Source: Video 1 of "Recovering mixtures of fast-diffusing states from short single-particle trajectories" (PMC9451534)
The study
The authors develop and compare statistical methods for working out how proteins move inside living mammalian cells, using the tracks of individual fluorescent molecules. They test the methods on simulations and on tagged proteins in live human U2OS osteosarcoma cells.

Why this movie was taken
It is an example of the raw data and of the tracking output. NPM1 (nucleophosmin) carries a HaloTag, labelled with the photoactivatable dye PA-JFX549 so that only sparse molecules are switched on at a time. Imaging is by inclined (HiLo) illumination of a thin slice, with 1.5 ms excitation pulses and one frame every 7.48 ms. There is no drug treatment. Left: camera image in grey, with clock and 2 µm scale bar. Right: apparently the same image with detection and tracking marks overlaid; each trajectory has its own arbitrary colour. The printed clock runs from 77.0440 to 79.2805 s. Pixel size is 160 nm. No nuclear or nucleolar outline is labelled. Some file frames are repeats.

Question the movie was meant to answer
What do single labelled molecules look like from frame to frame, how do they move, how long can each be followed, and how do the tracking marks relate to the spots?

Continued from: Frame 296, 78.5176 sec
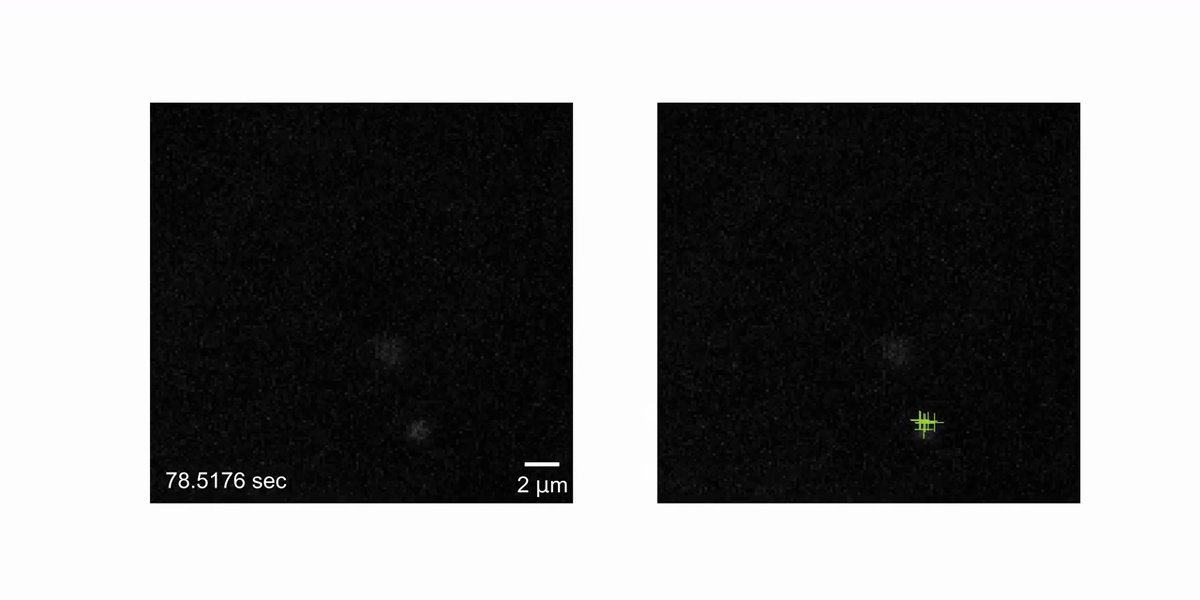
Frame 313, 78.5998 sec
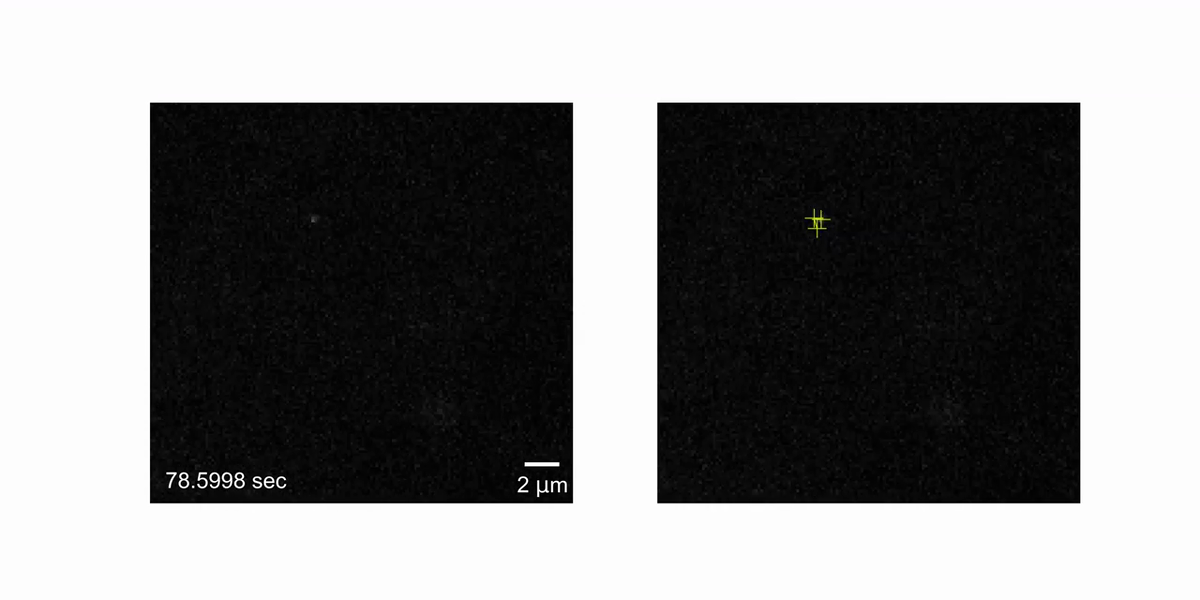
NPM1 mostly slips out of the focal slice in this interval, so track endings here reflect axial movement as much as dye loss. The lower molecule broadens into a dim glow within 15 ms of the previous view, and faint light remains within about 1 µm of its site until 78.570 s, marked only at 78.555 and 78.570 s and under a new identity each time. One slow NPM1 hovering out of focus would explain this, although successive molecules could too. No clear glow remains there at 78.585 s, yet one lies about 1.7 µm from the original site now, so continuity is uncertain. The broad central glow fades by 78.548 s without ever being tracked.

Near the upper left, a diffuse NPM1 at 78.585 s is already compact in the next frame, probably by moving into focus. Its three localizations span about half a micrometre. Free diffusion could produce that, as could slower motion plus localization error from the initial blur, so its state is undecided. A faint spot about 3 µm from the lower glow gives only one detection, too few to judge its motion.

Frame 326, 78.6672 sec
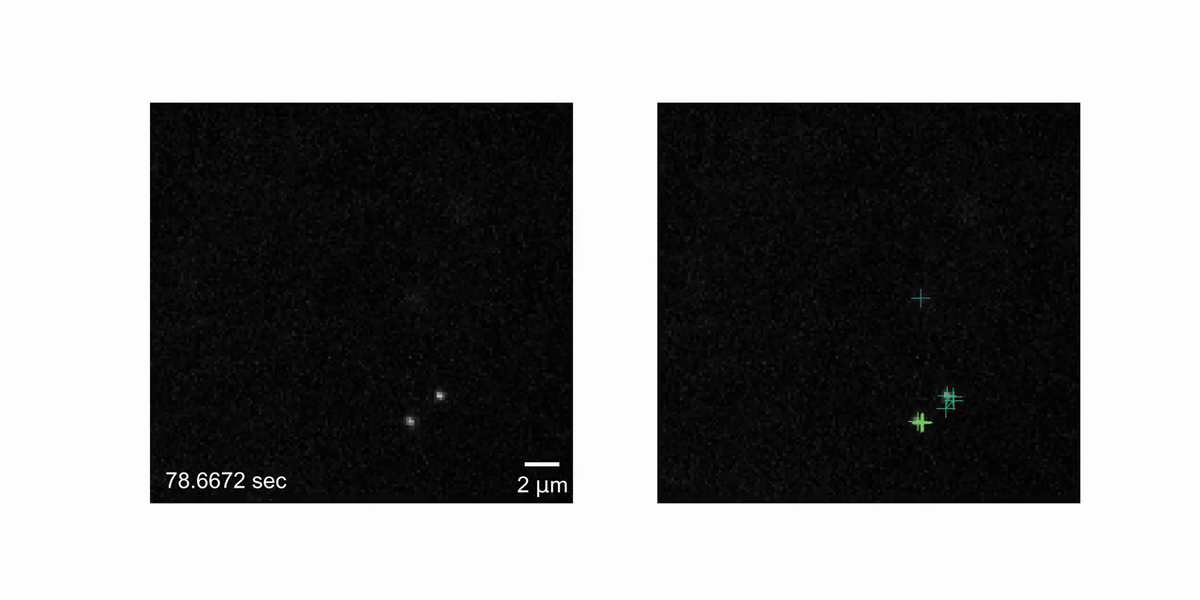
NPM1 passes through the focal slice rather than just appearing and bleaching. The upper-left molecule, diffuse and then compact in the previous note, turns diffuse again by 78.607 s and is gone 7.48 ms later. That brief transit, with a lateral spread somewhat under 1 µm, makes mobile NPM1 more likely than a long-held molecule.

After a gap without clear spots, two molecules about 1.5 µm apart are visible by 78.645 s, first blurred, then sharp 22 ms later. Both have probably moved axially into focus. The left one keeps its localizations within about 0.3 µm, so it looks laterally restrained, but its gradual sharpening argues against a completely fixed anchor. Its neighbour shifts about half a micrometre in its first linked step, then stays closer, suggesting looser motion, though early blur adds error. It started almost where a glow lay at 78.600 s, so it may be that NPM1 returning, or a new activation.

A faint central molecule has one detection, and a glow farther up is marked only once although it lasts at least 20 ms; neither reveals a mobility state.

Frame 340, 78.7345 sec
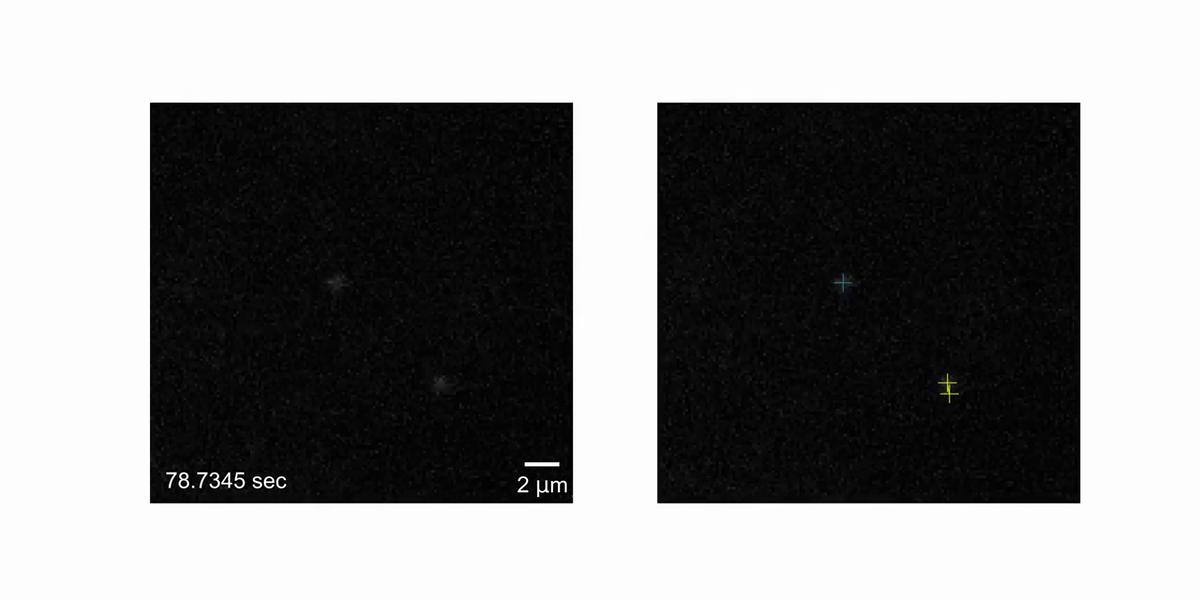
Of the two neighbouring NPM1 molecules, the left one proves looser than it looked. Still sharp, it has drifted about 0.7 µm from its first position by 78.682 s and is gone 7.48 ms later, which fits bleaching or a dark state better than drift out of focus. The right one outlasts it and stays within roughly half a micrometre until 78.712 s; weak binding or crowding could hold it this way, though steps of about a quarter micrometre per interval do not suggest firm attachment.

By 78.727 s a blurred molecule with a new track identity lies within about half a micrometre of that site, then shifts about 0.6 µm in one 7.48 ms step. This may be the same NPM1 loosening and moving axially, but a different molecule, or blur inflating the step, would look similar.

The faint central NPM1 lingers near its site for about 40 ms with interrupted tracking, suggesting slow lateral motion out of focus. The brighter molecule at 78.712 s, about 3 µm away, is too far to be the same one. The blurred left-central molecule now has only one detection.

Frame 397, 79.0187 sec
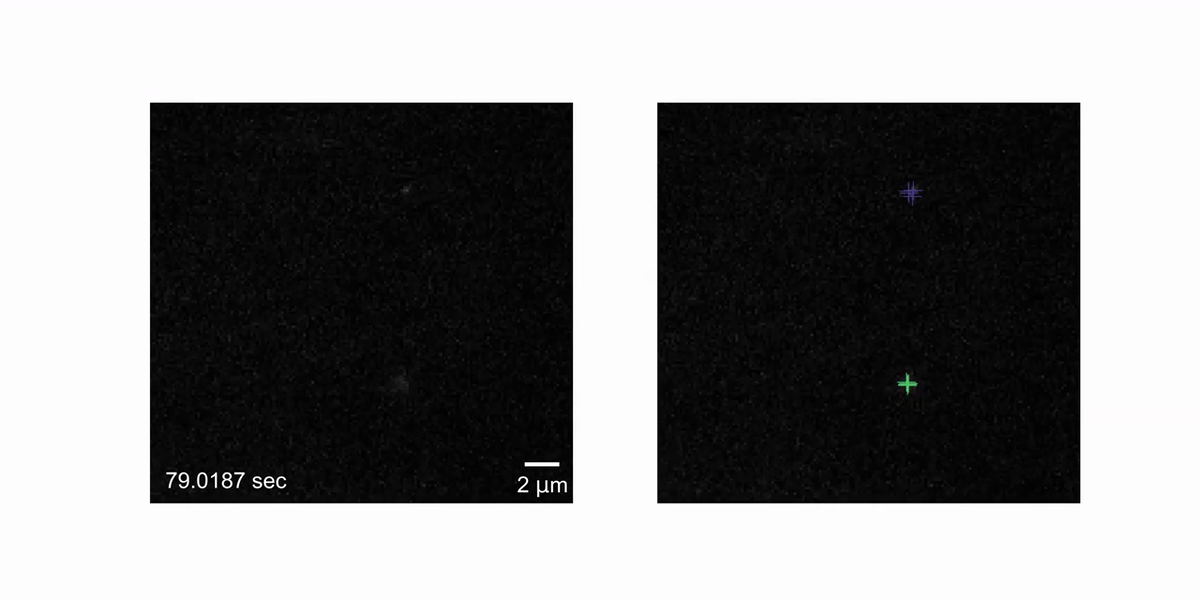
NPM1 is sampled mainly as brief appearances over this 284 ms, with complete turnover of the visible molecules. The right-hand molecule sharpens, then blurs at 78.757 s after covering about 0.9 µm, and is gone 7.48 ms later. At 78.779 s a compact spot nearly 4 µm from it carries two nearly coincident localizations. It is too far away to be a likely continuation. A diffuse glow beside it suggests a second NPM1 out of focus, a situation that makes linking less certain.

No molecule is detected at 78.832 s, and a blurred one about 1 µm from that spot, tracked at 78.862–78.869 s and a glow by 78.877 s, could be either NPM1 or a new one. A left molecule stays within about half a micrometre for about 40 ms (78.899–78.936 s); another, roughly 5 µm away at 78.966 s, has one detection and is probably unrelated. Mobile NPM1 is present too: a sharp molecule covers about 0.8 µm in 15 ms from 78.981 s, then vanishes.

Now two new molecules each show tightly grouped localizations, the lower within about a pixel despite its blur. Attachment to large assemblies or crowding could restrain them laterally, but such short tracks cannot establish binding.

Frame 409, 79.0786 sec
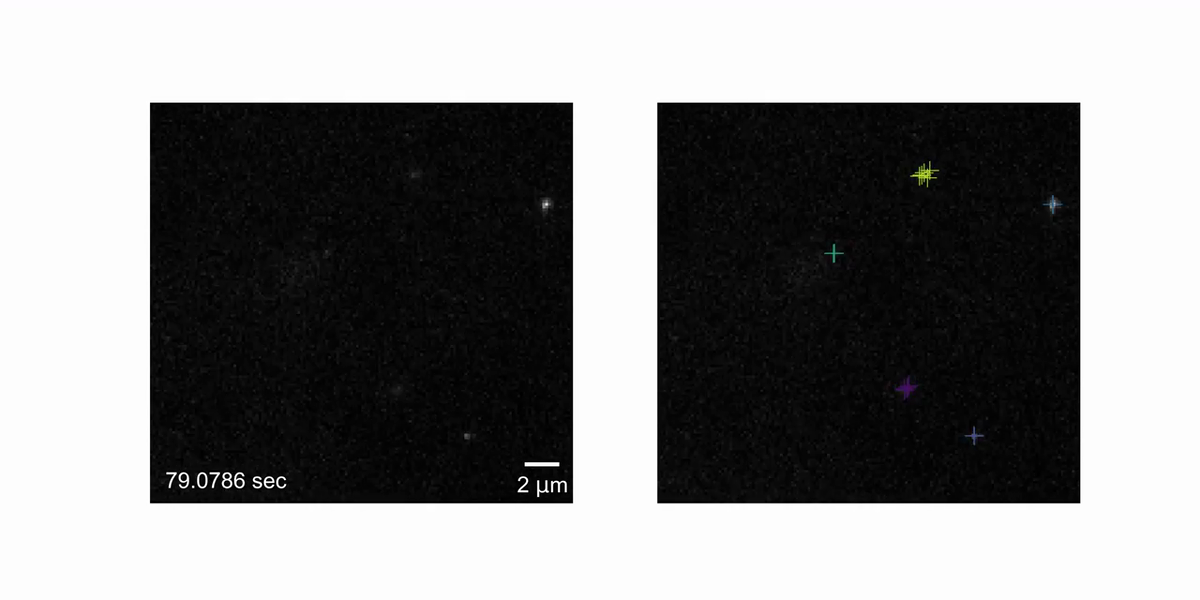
One NPM1 probably keeps almost the same site for at least 60 ms, strengthening the earlier hint of restraint. The lower molecule stays within about 0.3 µm despite a change of track identity by 79.041 s. Large RNA-protein assemblies could hold it, though its persistent blur adds localization error. Two molecules about 1.5–2.5 µm away appear together at 79.026 s and are gone by 79.049 s; such crowding complicates linking.

The upper NPM1 is probably looser, moving in and out of focus: sharp at 79.026 s, an untracked glow at 79.041 s, then sharp at 79.056 s under a new identity, and dim now. If it is one molecule, it has shifted about 1.3 µm overall while its latest track stays within 0.6 µm or so, which crowding or weak binding could produce. A second molecule remains possible.

By 79.071 s three widely separated molecules have appeared, perhaps from one activation pulse. Each barely moves over the next 7.48 ms, too briefly to establish binding.

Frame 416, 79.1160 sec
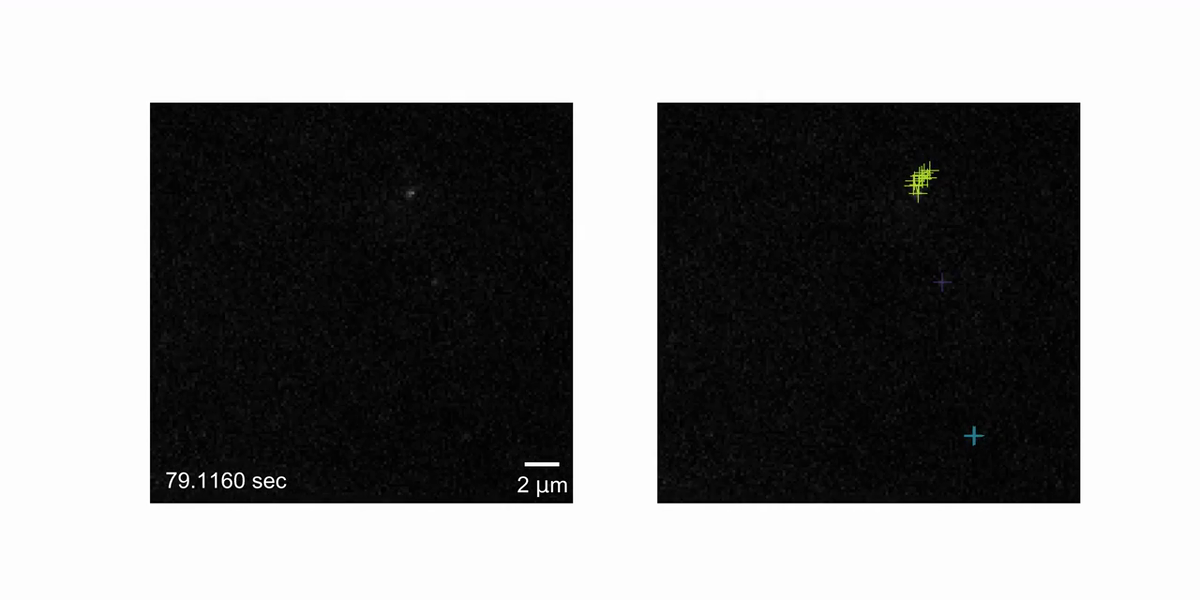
NPM1's upper molecule now looks less restrained than it did: on one continuing track it drifts roughly 1 µm in 37 ms, spreading its localizations over about 1.4 µm, so my crowding or weak-binding reading is weaker. It dims to a diffuse glow at 79.109 s, then sharpens 7.48 ms later, probably moving in and out of the focal slice. Slow diffusion explains this without binding.

The lower-right NPM1 is the stillest. It vanishes at 79.086 s but reappears by 79.101 s within about a pixel under a new track identity and is nearly dark now. One blinking molecule held by a large assembly fits best, though 45 ms is short.

The previously held lower NPM1 disappears in one interval, more likely by dye loss than release. The blurred spot then detected about 2 µm away is too far for the same molecule. At the right edge, another broadens, then fades without leaving its site, suggesting axial drift. A faint central detection is too brief to judge.

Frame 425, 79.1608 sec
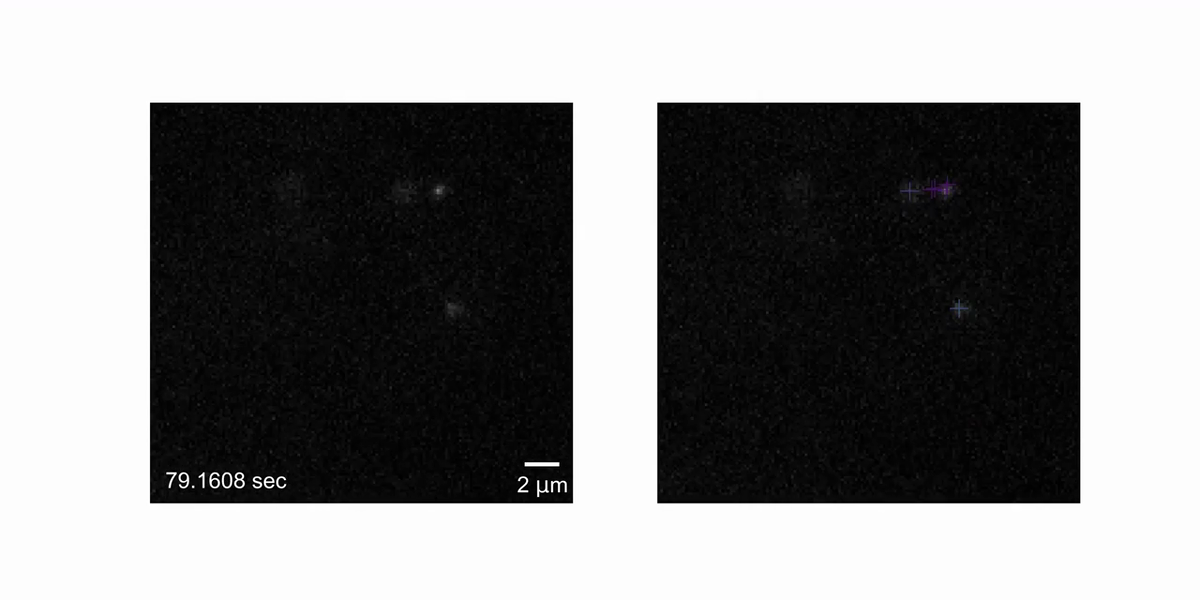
One NPM1 is probably anchored for about 75 ms, which strengthens the earlier reading of the lower-right molecule. Nearly dark at 79.116 s, it is bright again at 79.131 s within about a pixel of its site, now under the same track identity, and stays there through 79.146 s. Dye blinking on a molecule held by a large, slow assembly still fits best. It is gone at 79.161 s, more likely by dye loss than release. A faint neighbour 2 µm away gives one detection.

The drifting upper NPM1 is lost by 79.131 s. A sharp molecule about 0.8 µm away at 79.138 s may be its return or a new activation. It blurs in place 7.48 ms later, and by 79.161 s a sharp and a blurred molecule flank that site, 2 µm apart. The track links to the sharp one, a shift of nearly 1 µm, but either could be the original, so this apparent mobility is insecure.

Defocused NPM1 toward the upper left goes untracked.

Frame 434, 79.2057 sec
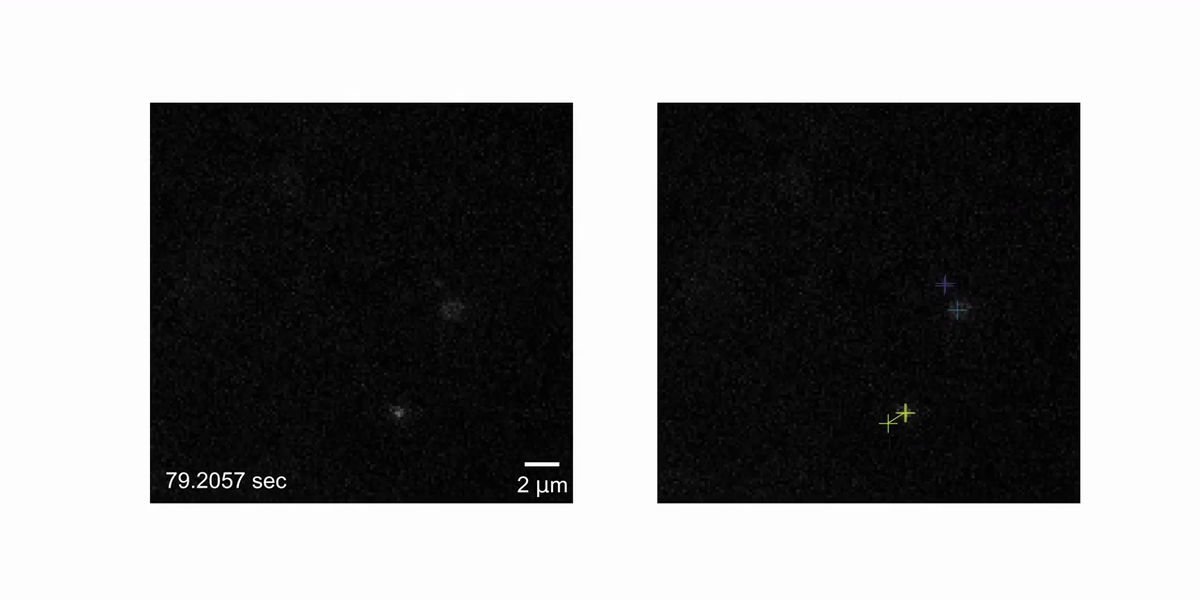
NPM1 again mixes restrained and loose molecules, and one apparent jump probably says more about linking than motion. A lower molecule holds its site from 79.168 to 79.191 s, despite a change of track identity, as expected if a large assembly holds it. Its track then steps about 1.2 µm in 7.48 ms to a brighter spot, which stays put. Release and recapture are possible, but that step is improbably large for NPM1. It ends about 0.6 µm from where a second molecule briefly appeared at 79.168 s, so two molecules may have been joined.

The right-hand NPM1 stays within about 0.2 µm for 45 ms, although blur and a missed detection limit any claim of anchoring. A left-central one covers roughly 1 µm in three localizations and is gone 7.48 ms later, consistent with diffusion. The upper molecule drifts back nearly 1 µm while dimming, so its earlier shift looks less like sustained movement. At upper left, a diffuse NPM1 sharpens for one detection, probably crossing focus.

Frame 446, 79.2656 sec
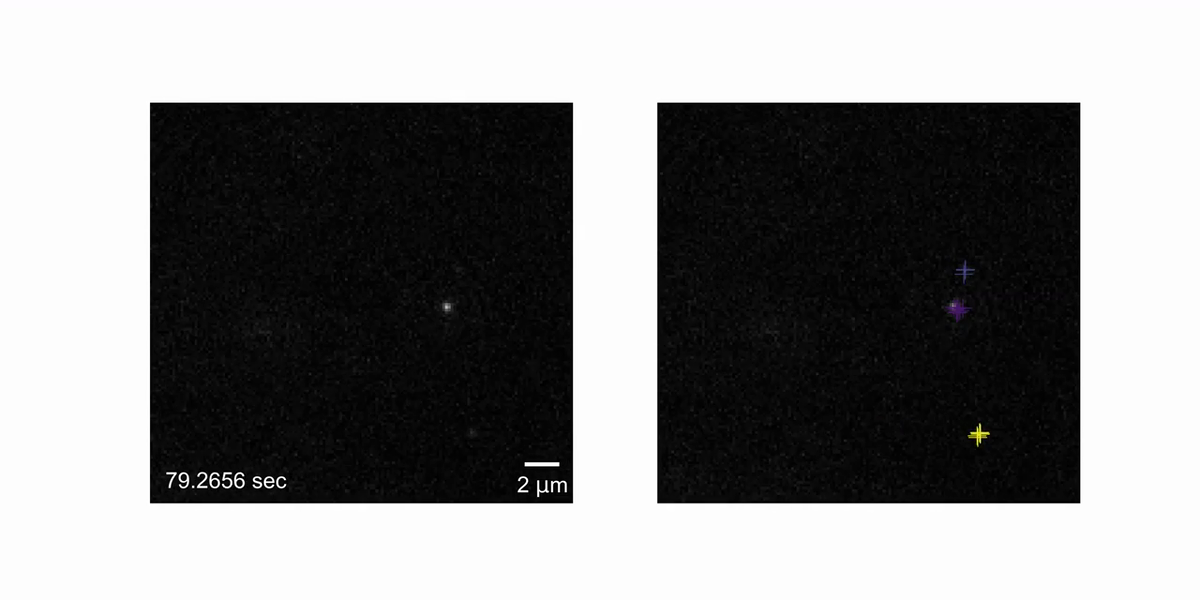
The right-hand NPM1 is probably laterally restrained for about 100 ms, longer than the previous note could show. It goes undetected as a diffuse ring at 79.213 s, is re-tracked under a new identity by 79.221 s, and its blurred localizations scatter by only about 0.1 µm until 79.258 s. One 7.48 ms frame later the blur is replaced by a bright, compact spot about 0.3 µm from the cluster, and no obvious glow remains around it. A single NPM1 would have to move into focus abruptly after staying put for 100 ms, as if briefly released; the first molecule going dark as a second activates beside it would need a coincidence. Neither is settled.

The brighter lower NPM1 holds its site after the suspect 1.2 µm link, then dims and is gone by 79.228 s. At 79.258 s a faint spot is detected once within about 0.3 µm of the site before that link, which strengthens the case that two slow molecules were joined by mistake. A dim NPM1 about 4 µm away, too far to be the same one, stays within about 0.3 µm for nearly 40 ms.

The faint NPM1 seen just above the right-hand one at 79.206 s is lost, and another appearing about 1.3 µm from it at 79.251 s may be it or a newcomer.

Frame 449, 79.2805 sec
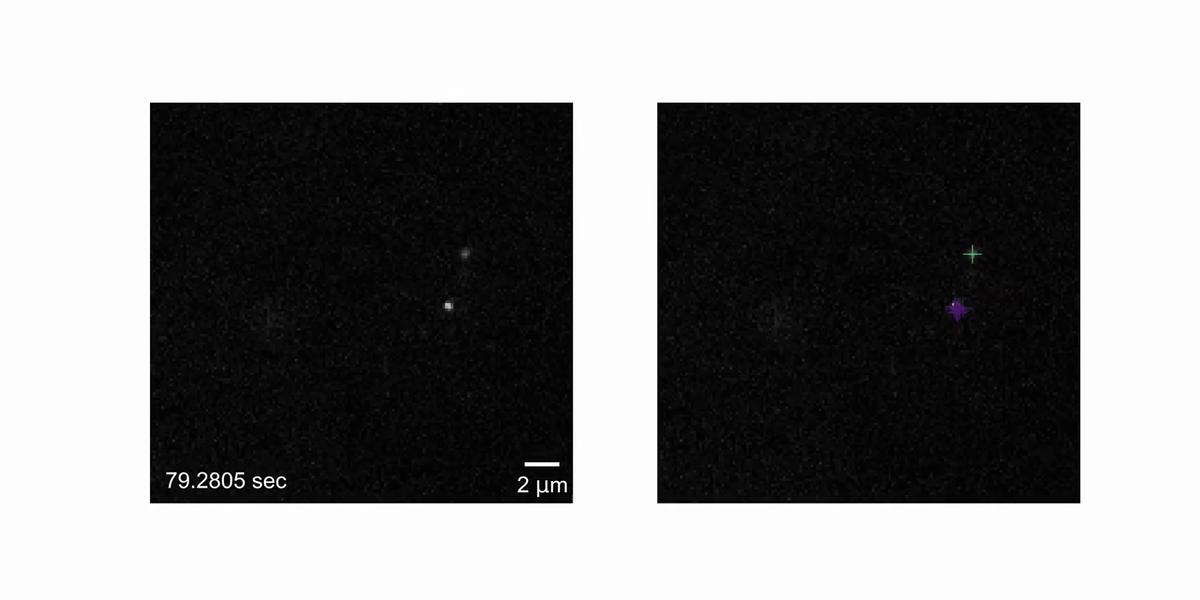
The right-hand NPM1 still looks laterally restrained over its short sharp stretch. It remains compact and bright and moves about a pixel per frame or less over the last 15 ms, at the edge of its cluster of localizations, about 0.3 µm from the centre. If this is the molecule that was blurred until 79.258 s, the apparent dwell now reaches about 120 ms, and attachment to a large RNA-protein assembly or strong crowding would explain that. If a second NPM1 took its place, the sharp one has been followed for only 15 ms, too briefly to establish binding. Because the movie ends with it still emitting, either time is only a minimum.

The dim lower NPM1 is gone by 79.273 s, more simply by dye loss than release. The faint upper one is lost in the same interval, and by 79.281 s a brighter molecule lies a little over 1 µm away under a new identity. It may be the same NPM1 having diffused for 15 ms, but a very faint glow nearer the old site makes a newcomer equally plausible. On the left, a diffuse glow persists untracked, probably an NPM1 out of focus.

